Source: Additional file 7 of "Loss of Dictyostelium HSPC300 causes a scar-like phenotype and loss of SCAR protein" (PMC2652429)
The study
SCAR/WAVE proteins link signalling to actin polymerisation and work in a five-member complex that includes the very small protein HSPC300. The authors disrupt the hspc300 gene in the amoeba Dictyostelium discoideum and compare the mutant with wild-type and scar null cells in protein levels, movement, growth and development.

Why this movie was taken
It is the wild-type reference for a matching movie of hspc300 null cells. Developed cells, not growing (vegetative) ones, are filmed under a layer of agar in a gradient of cAMP. The wild-type strain used in the paper is NC4A2. Imaging is DIC, with no fluorescent marker, in a single panel. The caption gives one frame every 30 s, so 60 frames would cover about 30 min; the methods give 10 s for phase-contrast movies. No clock, scale bar or arrow is visible in the frames supplied, and the gradient direction is not stated.

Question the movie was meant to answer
How do developed wild-type cells move in a cAMP gradient under agar, and what shape and protrusions do they have?

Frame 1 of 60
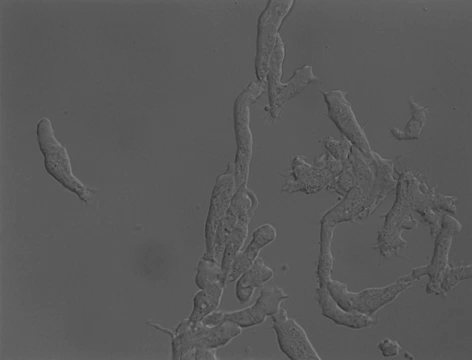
These are starved, developed Dictyostelium amoebae, which have switched from feeding to aggregation and now crawl toward cAMP. In work on this organism, cAMP binds the receptor cAR1, and G-protein and Ras signalling bias where protrusions form and survive. Active Rac engages the SCAR complex, including HSPC300, which switches on Arp2/3 to build branched actin that pushes out pseudopods. Myosin II contracts the rear and restrains the sides. This wild-type movie shows what that machinery achieves when intact, as the baseline for hspc300 null cells.

Many cells are already polarised: the lone cell has a smooth, rounded end and tapers to a narrow, frayed one, probably its front and its tail with retraction fibres, though one frame cannot prove direction. Other cells touch end to end and side by side in branching chains, resembling the streams developed cells form through adhesion and by relaying cAMP to followers. Polarity is not uniform, however. Some clustered cells are broad and irregular with fine spikes, which could be filopodia or retraction fibres, and chains point several ways, so neighbours may be competing with the imposed gradient. The agar overlay probably flattens the cells, making their outlines and granular interiors easy to follow in DIC.

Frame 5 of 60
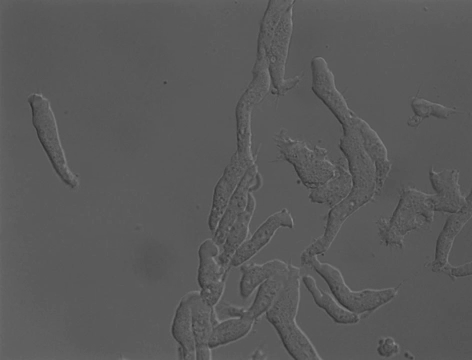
The polarised cells are turning front protrusion and rear retraction into net travel. The lone cell advances roughly a third of its length with its blunt end leading and its narrow tail drawn up behind, which confirms the polarity suggested earlier. Its front broadens and changes contour while its flanks stay smooth, as expected if SCAR- and Arp2/3-driven actin assembly is confined to the front and myosin II pulls in the rear, though DIC shows neither.

The leader of the neighbouring chain moves in a similar direction and its followers trail closely. At that chain's end, a cell withdraws its spiky tail, leaving two blunt-ended cells below, the broader still close behind it. Matching headings suggest a shared cAMP cue, either imposed or relayed.

Not every cell follows: one beside the central cluster pushes a pseudopod sideways, and its tip widens into a hook. The ragged, spiky cells separate from the chain and change shape with less coordinated advance, so they are probably less strongly polarised.

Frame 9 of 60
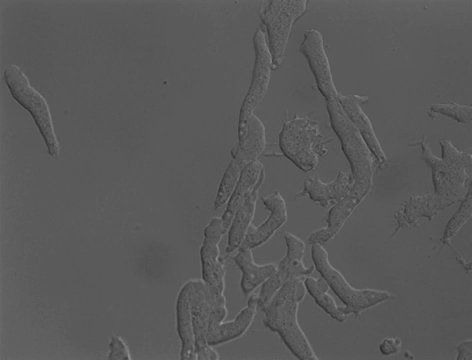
The polarised cells now show how they steer: a front widens, then one part of it grows while the rest is withdrawn. The lone cell's front spreads into a broad, flat end, then one corner advances and the other is absorbed, bending the cell onto a new heading as its tail follows. The hooked cell does the same: a new protrusion rises from its tip while the sideways corner fades, turning it toward its neighbours' heading. Its earlier sideways push was therefore a correctable detour. Stronger cAMP signalling on one side probably sustains SCAR-driven actin there, while the losing side starves of activators or is contracted.

In the central chain, a follower pushes a smooth, blunt front alongside the tail of the cell ahead, so contact does not stop protrusion. The ragged cell separates from its neighbour and becomes more compact. Its thin side fibres hold their outer ends in place, favouring anchored retraction fibres over exploring filopodia.

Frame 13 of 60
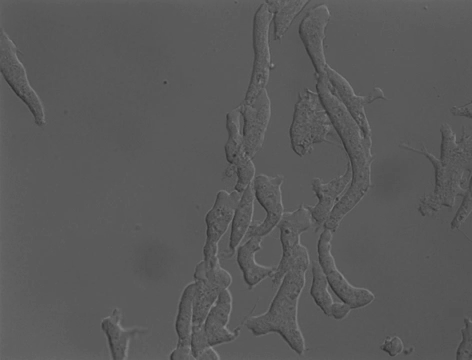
The amoebae now form more protrusions than they use, while the group keeps advancing. The hooked cell's front spreads, briefly splits into two lobes, then fills in as one broad front. The cell below it turns a pointed tip into a blunt front that widens sideways until it meets its neighbours. Beside the right-hand chain, a cell extends a side pseudopod, but its new front slides forward along the neighbour and the pseudopod thins to a stalked knob. Losing protrusions probably forfeit SCAR-driven actin assembly to the front that keeps the stronger signal, or better traction.

Flank suppression is incomplete: a large cell at the base of the cluster grows a blunt lobe near its rear while its body still moves up. Followers remain close behind the tails ahead, and the lone cell keeps its heading, partly leaving view. The ragged cell loses its long fibre toward the central chain, then spreads against the right-hand chain, so it remains motile though poorly polarised.

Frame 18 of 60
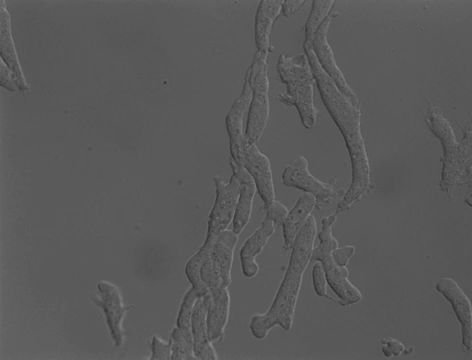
The amoebae consolidate competing ends into single front–rear axes and rebuild head-to-tail files. The formerly hooked cell straightens and pushes its front against the chain ahead. The curved cell behind it sends out a new front that reaches its tail, then unbends. Following a tail fits relayed cAMP, possibly reinforced by adhesion and contact.

The large basal cell has not turned its rear lobe into a front: the lobe stays nearly in place while the pointed tail retracts and the opposite end advances, so for now the lobe trails, perhaps held by stronger adhesion. Beside the right-hand chain, the stalked knob disappears into a smooth flank, confirming that it was a losing pseudopod.

The ragged cell leaves that chain and moves with its neighbours, with a broad spiky front and a narrow, rounded rear; it is therefore becoming polarised, probably through rear myosin II contraction. Correction is still local: a small cell lower down extends a broad front away from the chain, while another pushes out a side lobe.

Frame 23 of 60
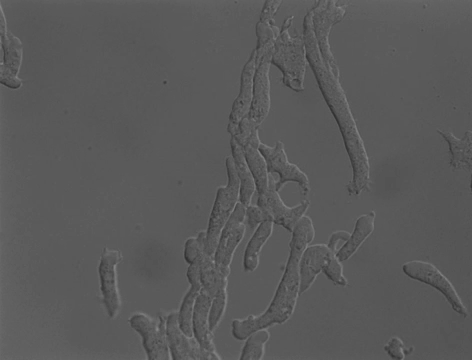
The amoebae pull their front–rear axes further into line, but some reopen the choice of front. The right-hand chain's rear cell draws in its spiky tail, and its link to the cells below stretches to a thread, then vanishes; rear contraction probably overcame adhesion there. Among those cells, the earlier side lobe elongates into a new leading end and its cell slides clear. A thin arched strand now joins its flank to the curved cell behind; it rises from the curved cell, so it is probably that cell's new, slender protrusion rather than a tail left by the leaver.

The stray cell once extending a broad front away now contacts the central chain, while its tail stays attached below, enclosing a rounded gap. Beneath it, a blunt end narrows to a point while its cell appears to push a new front toward the chain, suggesting SCAR-driven actin assembly has shifted across the cell.

The large basal cell also reopens its choice: one branch of its trailing lobe extends sideways while the opposite front nearly stalls. Meanwhile, the lone fibre-bearing cell advances with straighter, smoother flanks.

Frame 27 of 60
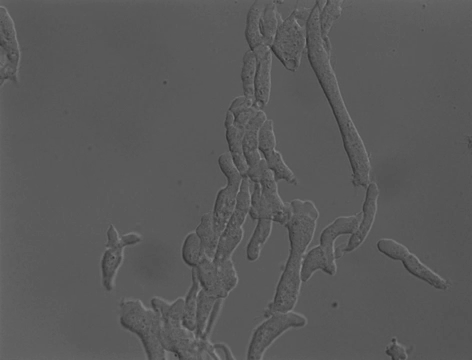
The amoebae are settling several contests between protrusions, and files rejoin head to tail. The large basal cell's side branch loses; it shrinks to a ruffled remnant while the stalled front spreads into a broad, lobed sheet. SCAR-driven actin assembly has probably returned to that end, with myosin II drawing in the rear. The cell behind runs into this rear and bends its front sideways, so contact can deflect a follower.

Elsewhere, a cell extends a slender front to the tail of the right-hand chain, while the curved cell's arched arm thickens into a front close behind. The stray cell's attachment stretches to a thread and breaks, opening the rounded gap as its tail draws toward the central chain.

The lone cell with the flat front splits it into two narrow arms, still unresolved, while its tail advances. The other lone cell pushes out a clear, rounded lobe that swells beyond a neck and then fills with granules; this may be bleb-like, pressure-driven expansion, known under agar, though a pseudopod is possible.

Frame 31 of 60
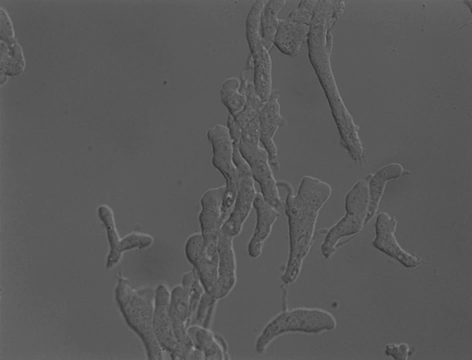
The amoebae show that contact between files is provisional: a cell that loses the tail ahead may turn away. As the right-hand chain withdraws its frayed tail, the slender follower fails to keep up, so the earlier rejoining was brief; its front bends sideways, while the curved cell straightens and moves up alongside it.

The large basal cell is now clearly polarised, with a broad, nearly granule-free front advancing and a tapered rear lifting off the cell behind until only a thread joins them. Arp2/3-built actin probably excludes organelles from that front, although blebbing also makes clear caps. The deflected follower keeps growing sideways into a crescent, so it does not resume its leader's heading once released.

The two-armed lone cell lengthens both arms as its body shrinks, so neither yet wins. The other lone cell raises a new front from its former lobe, turning more nearly parallel to its neighbours. In the lower cluster, the ragged joint margin resolves into separate blunt fronts.

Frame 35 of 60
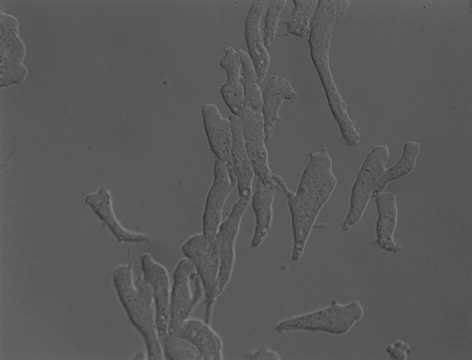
The amoebae resolve more of their competing ends into single axes, and several regain a heading close to the group's. The two-armed lone cell finally chooses: its upper arm broadens into a ruffled, forked front, while the other thins into a trailing tail. SCAR-driven actin assembly has probably concentrated in the winner, leaving the loser to myosin II.

The slender follower's sideways bend was temporary, since its front swings back toward the file's heading as it and its partner diverge into a V. The small cell below straightens and brings its front to their base, restoring contact. The crescent follower loses its thread to the leader and widens its front, yet still travels mostly sideways.

The large basal cell keeps advancing, but its broad front narrows to a small, lobed tip. Its flank link to the central chain straightens without breaking, suggesting tension. Within that chain, crowded cells line up side by side, although the spiky cell alongside spreads its front outward.

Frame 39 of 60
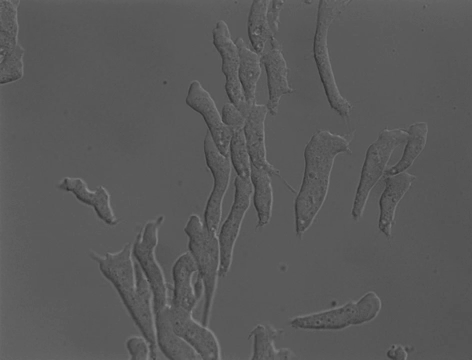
The amoebae keep choosing among several possible fronts, and contact with a cell ahead seems to bias some choices. The spiky cell's outward spread proves temporary: it shrinks to a small spiky corner while a narrower front reaches the tail above. The large basal cell's narrow tip widens, then one corner extends toward the retraction fibres of the long cell ahead. Relayed cAMP or adhesion to the fibres could each favour that side. Its flank link thins from an arm to a thread without breaking.

In the right-hand group, the slender cell and its partner close their V into a loop as one front bends onto the other's flank.

The formerly two-armed lone cell splits its front again, and the outer branch wins, carrying it away from the files; internal competition therefore continues without a neighbour. The sideways-moving follower replaces a two-lobed front with one smooth, swollen lobe beyond a neck, perhaps partly pressure-driven. In the central chain, by contrast, a smooth-capped front elongates steadily, fitting sustained SCAR-driven actin assembly.

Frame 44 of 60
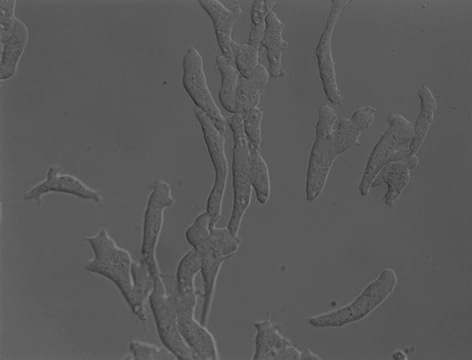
The amoebae reach the tails ahead by splitting fronts and, in one crowded place, apparently by crossing over each other. The large basal cell first extends its side corner, then raises a smooth second lobe from the opposite corner, and a cleft deepens into a Y. The new lobe lies just behind the long cell's retreating tail while the side arm veers off, so earlier contact with the fibres did not settle its direction. SCAR-driven actin assembly probably persists at two sites. Its thread to the central chain breaks as it advances. Below that chain, a second rounded front appears beside a broad follower, each front behind its own tail. The new one has its own smooth edge across the follower's flank and lies in line with a hook-shaped cell pressed against the other side, so it is probably that cell's front sliding across rather than a split front.

Other axes sharpen. The sideways follower's neck disappears into one smooth, curved body turning toward the group's heading, so that lobe became a productive front, whether or not a bleb began it. The slender partner straightens and pulls ahead, while the small cell behind broadens irregularly.

The left lone cell raises a new flank protrusion, reopening its choice. The spiky cell beside the lower cluster draws its tail in faster than its front advances, shortening, probably through myosin II contraction.

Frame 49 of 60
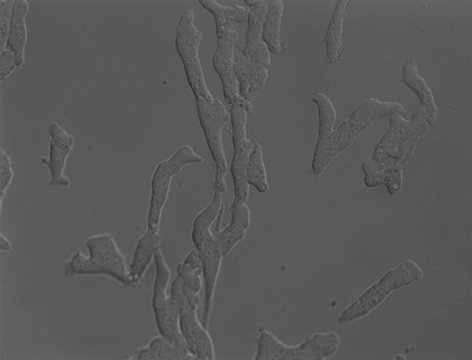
The amoebae now turn side protrusions into fronts, and some extend two fronts at once. The left lone cell gives its flank protrusion the whole cell: the protrusion widens, both old ends draw in, and the body swings about a right angle toward the group's heading. SCAR-driven actin assembly has probably moved to the flank, with myosin II retracting the former ends.

Below the central chain, the two joined fronts lengthen behind different tails, so contact has not simply blocked them. The hook-shaped cell's vesicle-bearing rear is meanwhile drawn up toward their shared base and shrinks, which fits two overlapping cells, each following its own tail by relayed cAMP or adhesion, better than one cell with two fronts. The large basal cell does stretch two arms: one bends forward while the other reaches the right-hand group, with no winner yet.

Within the central chain, one follower's forward arm thins to a thread and disappears, leaving a compact, slow-moving cell. Nearby, threads linking the two files vanish as the left follower widens its front. The lone cell at the lower right straightens and keeps its diagonal heading.

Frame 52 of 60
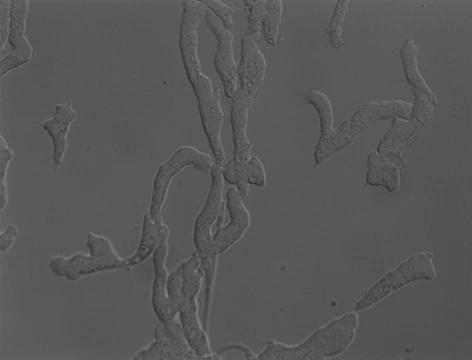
The amoebae remake contacts as single fronts grow toward neighbours. The ragged cell at the bottom gathers its two lobes into one broad front that reaches the tail of the lone diagonal cell, whose own front fans out as it advances. Relayed cAMP could guide this follower, though a shared gradient would also fit. Left of the central chain, the hooked cell fills its narrow tip into a blunt front that bridges the gap to the files, probably through sustained SCAR-driven actin assembly.

The compact cell beside the central chain keeps moving: a lobe swells from the opposite side of the file while its exposed part shrinks. It seems to be squeezing across its neighbour, although the lobe could belong to the file cell.

The broad lower-left cell commits more to its outward arm as the other narrows, stretching its tail away from the files. The large basal cell keeps both arms, so that contest is not settled. Below the central chain, both overlapping followers keep advancing as the last ragged remnant of the hook-shaped cell's rear is drawn in at their base. The left lone cell sharpens its rear and advances behind a changing, spiky front.

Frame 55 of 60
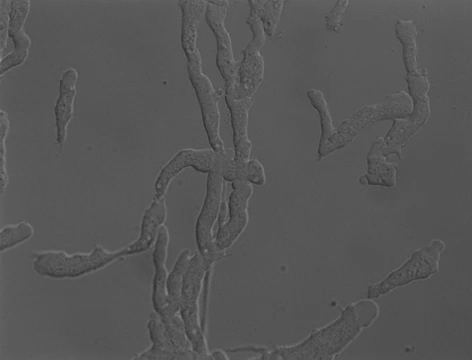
The amoebae settle more front contests, and one may be adding pressure-driven protrusion. The broad lower-left cell draws its side arm in to a nub while its outward front swells and advances, its tail stretching to a narrow strand. The large basal cell is tipping the same way: the arm touching the right-hand group broadens as the other thins, probably as SCAR-driven actin assembly concentrates in one front.

The bottom follower forms a granule-free cap, wide at first and then rounded, separated from its granular body by a sharp arc. Such an arc could be old cortex left as membrane blebbed from it. In other work under agarose, these scars fade within a few tens of seconds (PMC7007555), about one frame here. A clear zone seen in successive frames, with its arc reshaped, therefore needs repeated blebs or a clear actin-filled pseudopod. A small round knob at the rear of the spiky cell beneath the right-hand group persists over successive frames, so it may be a rear bud rather than a bleb.

The left lone cell loses its spikes, lengthens and advances behind a smooth cap. Meanwhile, the hooked cell extends its front across the left file as its tail draws in, so neighbours do not necessarily block advance. Of the two overlapping followers, the right one brings its front up to the tail ahead, and the outline of its own rear now shows across their shared base.

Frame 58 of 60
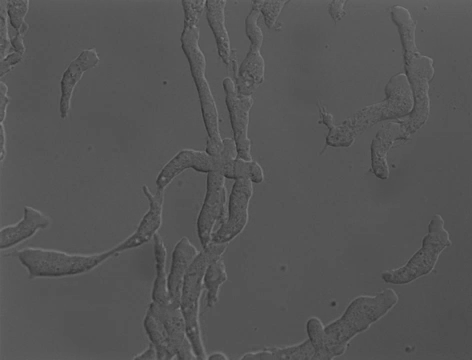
The amoebae bring two contests between fronts near their end, each loser being drawn in as its rival grows. The large basal cell shrinks its free arm to a spiky stub, while the arm touching the right-hand group swells and turns up along its neighbour. In the lower cluster, a different follower with two arms joined at one base thins and frays its left arm, which still touches the tail above, as its right arm broadens. SCAR-driven actin assembly has probably settled in the winners, with myosin II contracting the losers and the spikes left as retraction fibres.

The two overlapping followers above it are now separating: each draws up its own rounded rear, so they are two cells and neither front has been lost. The strand stretched below them thickens, frees its lower end and shortens into a compact, ragged body. It may be the left follower's tail tearing free or a small cell that had been stretched beside it. Higher up, a tail pulls away and the cell beneath sends a narrow front toward it, consistent with relayed cAMP.

The bottom follower loses its sharp arc as granules fill the cap and the front lengthens. That fits a bleb whose old cortex dissolved, without excluding a pseudopod. The left lone cell's smooth cap becomes ruffled as it veers.

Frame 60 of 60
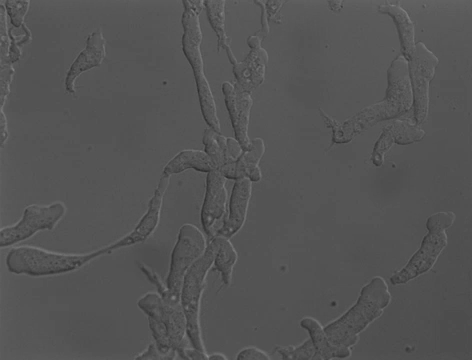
The amoebae finish some front contests and open others, still moving as the movie ends. The lower two-armed follower's left arm loses its hold on the tail above and shrivels, while its right arm swells behind a smooth, clear cap, confirming the winner. The two overlapping followers above it part at their base, each with its own bright vesicle, probably a contractile vacuole, in a separate rear. The ragged body beside them rounds out a new front and trails retraction fibres, so it now behaves as a small polarised cell.

The bottom follower shows how quickly a front can shift: a side lobe rises beside its tip and becomes the broad new front as the old tip is absorbed, probably through relocated SCAR-driven actin assembly. The lone cell ahead swells a clear cap beyond a neck, perhaps a bleb.

As tails pull away above the central crossing, rounded fronts push up behind them, consistent with relayed cAMP. Beneath the right-hand group, a small cell instead turns its front sideways.

These developed wild-type cells thus remain motile and elongated, steering by keeping some protrusions and withdrawing others.

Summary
Developed Dictyostelium crawl by building branched actin at a front and pulling in the rear. Known work assigns these jobs to the SCAR complex with Arp2/3 and to myosin II; unlabelled DIC shows only their likely results. Times assume 30 s per frame. At the start, elongated cells already formed head-to-tail files, and by 2 min blunt ends led while frayed tails followed. From 4 to 8.5 min, cells turned by widening or splitting a front and withdrawing the losing part, and files were rebuilt. Between 13 and 17 min, files broke and rejoined, and a follower that lost contact could turn aside. From 19 to 24 min, several cells kept two fronts, a follower probably slid across its neighbour, and a lone cell converted a flank protrusion into its front, swinging about a right angle. By 28.5 min two contests were ending and the overlapping followers were separating; new contests opened by 29.5 min. Cells remained motile: single axes kept changing, but most net travel kept one broad heading.

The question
The movie answers partly. Shape and protrusions are clear: most cells are elongated, with a broad, often smooth front and a narrow tail carrying retraction fibres (frames 1, 18, 35). Pseudopods form mainly at the front by widening or splitting, with some from flanks (frames 9, 13, 44–49), and losers are withdrawn; in other work, cells in a cAMP gradient likewise keep the better-oriented of two pseudopods (PMC2729408). A few clear caps resemble blebs (frames 26–29, 54–60). Movement is persistent but often corrected, commonly in files. Four of five separate cells followed for 8 or more frames had net headings within about 40° of one another; the fifth was the sideways follower. The first lone cell covered about 0.7 of its length in 8 frames. Chemotaxis is not proven, because the gradient direction is unstated and relayed cAMP or contact could also align cells. Absolute speed cannot be given without a scale bar and a certain frame interval. Any HSPC300 effect needs the matching mutant movie.

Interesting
1. A flank protrusion can take over a cell: the left lone cell turned about a right angle (frames 44–49). Polarity may therefore be reassignable even after development. The turn is certain, its cause is not. Test: image active Ras, a SCAR-complex marker and myosin II while moving a cAMP source.

2. Contact did not stop followers; some crossed their neighbours. A front emerged beside another cell's flank (frames 41–44), the pair looked like one two-lobed cell, then parted with separate rears (frames 58–60); a hooked cell also crossed a file (frames 52–60). Each of the pair kept behind its own tail, perhaps through relayed cAMP or adhesion; adenylyl cyclase ACA is enriched at cell rears and needed for streams (PMC5445419), and loss of TgrB1 weakens tail-following (PMC7213982). Confidence is high for two cells, low for the guiding cue. Test: mix differently labelled cells, image in depth, and use leaders lacking ACA or followers lacking TgrB1.

3. Clear lobes swelled beyond a neck and soon filled with granules (frames 26–27, 29–31), and another cap lay beyond a sharp arc (frames 54–55). Pressure may supplement actin-driven advance under agar. Blebbing is plausible, but bleb scars fade within tens of seconds (PMC7007555), too fast for these frames to separate blebs from clear pseudopods. Test: film membrane and F-actin together at about one frame per second, varying agar stiffness and using myosin II null cells.

